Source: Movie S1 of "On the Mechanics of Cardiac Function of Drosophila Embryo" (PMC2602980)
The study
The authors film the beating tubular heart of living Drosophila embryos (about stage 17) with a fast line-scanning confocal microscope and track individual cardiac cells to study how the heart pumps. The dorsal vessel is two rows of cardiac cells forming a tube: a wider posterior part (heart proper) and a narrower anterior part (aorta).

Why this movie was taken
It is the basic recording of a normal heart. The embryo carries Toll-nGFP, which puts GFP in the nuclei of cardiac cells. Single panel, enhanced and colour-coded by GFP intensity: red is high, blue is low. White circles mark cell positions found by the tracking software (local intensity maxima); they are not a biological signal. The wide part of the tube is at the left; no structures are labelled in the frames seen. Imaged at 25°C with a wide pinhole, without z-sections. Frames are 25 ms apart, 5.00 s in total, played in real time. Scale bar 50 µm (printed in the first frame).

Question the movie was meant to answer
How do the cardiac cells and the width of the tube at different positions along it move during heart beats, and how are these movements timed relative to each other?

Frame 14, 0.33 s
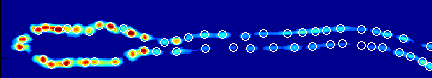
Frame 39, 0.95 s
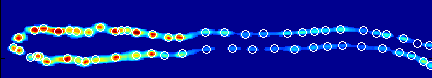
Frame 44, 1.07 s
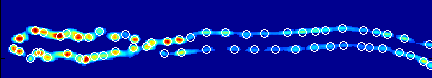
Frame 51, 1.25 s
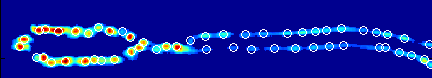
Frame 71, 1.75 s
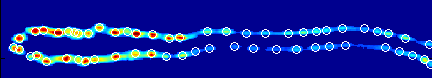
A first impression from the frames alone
One facing cell site leaves and re-enters the image on its own clock each beat, like a possible ostium. Frames: in the lower row the signal between two stable nuclei breaks into a gap during refilling (0.28–0.43, 1.27–1.55, 2.85–3.12, 3.77–4.00, 4.50–4.70 s). It is bridged again in late diastole (0.55–0.85, 2.42, 3.28–3.43, 4.12, 4.85 s), and an extra nucleus is detected there at beat onset (1.70, 3.50, 4.22, 4.90 s). Almost opposite, one upper-row nucleus becomes very dim at end-systole and early filling (1.12, 2.85, 4.40 s) and recovers through diastole, while its neighbours stay bright. The flanking nuclei are about equally far apart with and without the gap (0.33 versus 0.85 s), so simple stretching does not explain it. Established: ostia are inflow openings formed by cell pairs in the heart proper. Inference: these cells may fold out of plane as an inflow lip during filling and return before the beat. Local torsion or tilt through a fixed focal slab would look similar, and the display threshold exaggerates the gap.

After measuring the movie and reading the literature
Pulsing wall gap lies at a marked ostium
In one fly embryo's heart, a gap in the lower wall appears part-way through refilling in 5 of 5 beats, where the authors' own figure marks an inflow valve; whether it is the valve opening or a cell moving out of view is untested.

No test here can show a valve opening: that needs an ostial or membrane marker, depth and flow, and none is in these files. What follows concerns one heart and five beats.

The fly embryo's heart fills through paired side openings, the ostia. The first reader saw a break in the lower wall recurring each beat, with a dimming nucleus opposite, and proposed an ostium with its own timing.

The break is real in 5 of 5 beats. After converting the colour scale to intensity, I followed the wall between its flanking nuclei. The weakest level falls from about 27 during contraction to 2 at 250 ms after maximum contraction, then climbs to about 12 at 500 ms. The nuclei stay 18-21 pixels apart, and averaged signal falls by 79-86%, so neither stretching nor the display floor alone explains it. An unmarked lower interval behind it stays steady.

The other half is weaker. The upper nucleus dims 50-100 ms after maximum contraction in 5 of 5 beats, but three nearby nuclei dim too, which suggests this part of the wall moves out of focus. The lower gap follows the rear ostial sites more than its partner opposite, so a private clock is not supported.

The paper supplies the location. Figure 3A labels this break Cv2c, the anterior ostium, and Figure 2 displays it opening and closing without comment. The text says ostia close in contraction and open in relaxation. Reviews agree that ostial cells form the inflow openings.

Several measurements speak against a simple valve reading. Only 3 of 6 marked ostial sites lose signal during filling: both middle sites hardly change, one of which I had first used as a control, and the upper anterior site has other timing. An unmarked upper interval near the aortic valve also dips strongly. The gap begins when chamber width is already half to three-quarters recovered. In the actin movie only 3 of 5 ostial boxes fit.

The best account is still ordinary: the lower gap lies at the known anterior ostium, and its cell probably moves with the beat, at about 55%. Whether that cell folds inward, changes depth or slips behind its bright neighbour is untested; a faint tail beside the neighbour, seen in one beat, suits either of the last two. Brightness should not be read as inflow timing. The authors did not measure flow and saw no blood cells passing through.

What remains unreported is the mismatch between the rows. With one embryo and regional dimming, I give a true left-right difference about 8%.

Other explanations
1. Regional tilt or roll of the anterior chamber through the focal slab. Best reading of the upper-row dimming (about 75% for that row): several neighbours dim together. For the lower gap about 25%: against it, flank B is bright (52) when the gap is deepest; for it, flank A dims 52 to 39 and recovers slowly. The authors say the wide pinhole collects the whole depth, yet brightness varies with phase.
2. The dim nucleus slides beside or behind nucleus B and is hidden, about 20%: a faint tail trails outward from B at frames 45-50 just before the gap, seen in one beat only. It overlaps with ostial folding.
3. Stretching: excluded by constant separation.
4. Display floor alone: exaggerates the gap but signal still falls 79-86% in disk averages, which are themselves computed on floored data. Rejected as sole cause.
5. Wall geometry at the chamber-neck step: a 7-9 px step exists with and without the gap; not sufficient.

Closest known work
PMC2602980 (opened) is nearest: same movie, ostium drawn here, ostia described as open in relaxation. Left as new: only the per-site brightness timing and the row mismatch, in one heart.
PMC5044875 (opened by passages): svp cells form embryonic ostia and hemolymph enters there; no beat-phase imaging in the passages read.
PMC11925464 (opened by passages): larval hemolymph enters via ostia in diastole; larva, focused on the intracardiac valve.
PMC10130661, PMC8623483 (opened by passages): reviews naming ostia as inflow tracts.
PMC4857614: tried, not available.

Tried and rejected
Stretching. Threshold as sole cause. An independent clock. A single upper nucleus dimming alone. Column-maximum kymographs mix sliding with brightness, so wall-path measurements replaced them. Interval x 67-85 as a control: withdrawn because it overlaps marked Cv2b. S2 lip timing: compression steps prevent it. Beat 3 is an outlier: many anterior nuclei dim strongly and the lower site is dimmest at +75 ms. S3 kymograph not aligned to ostia.

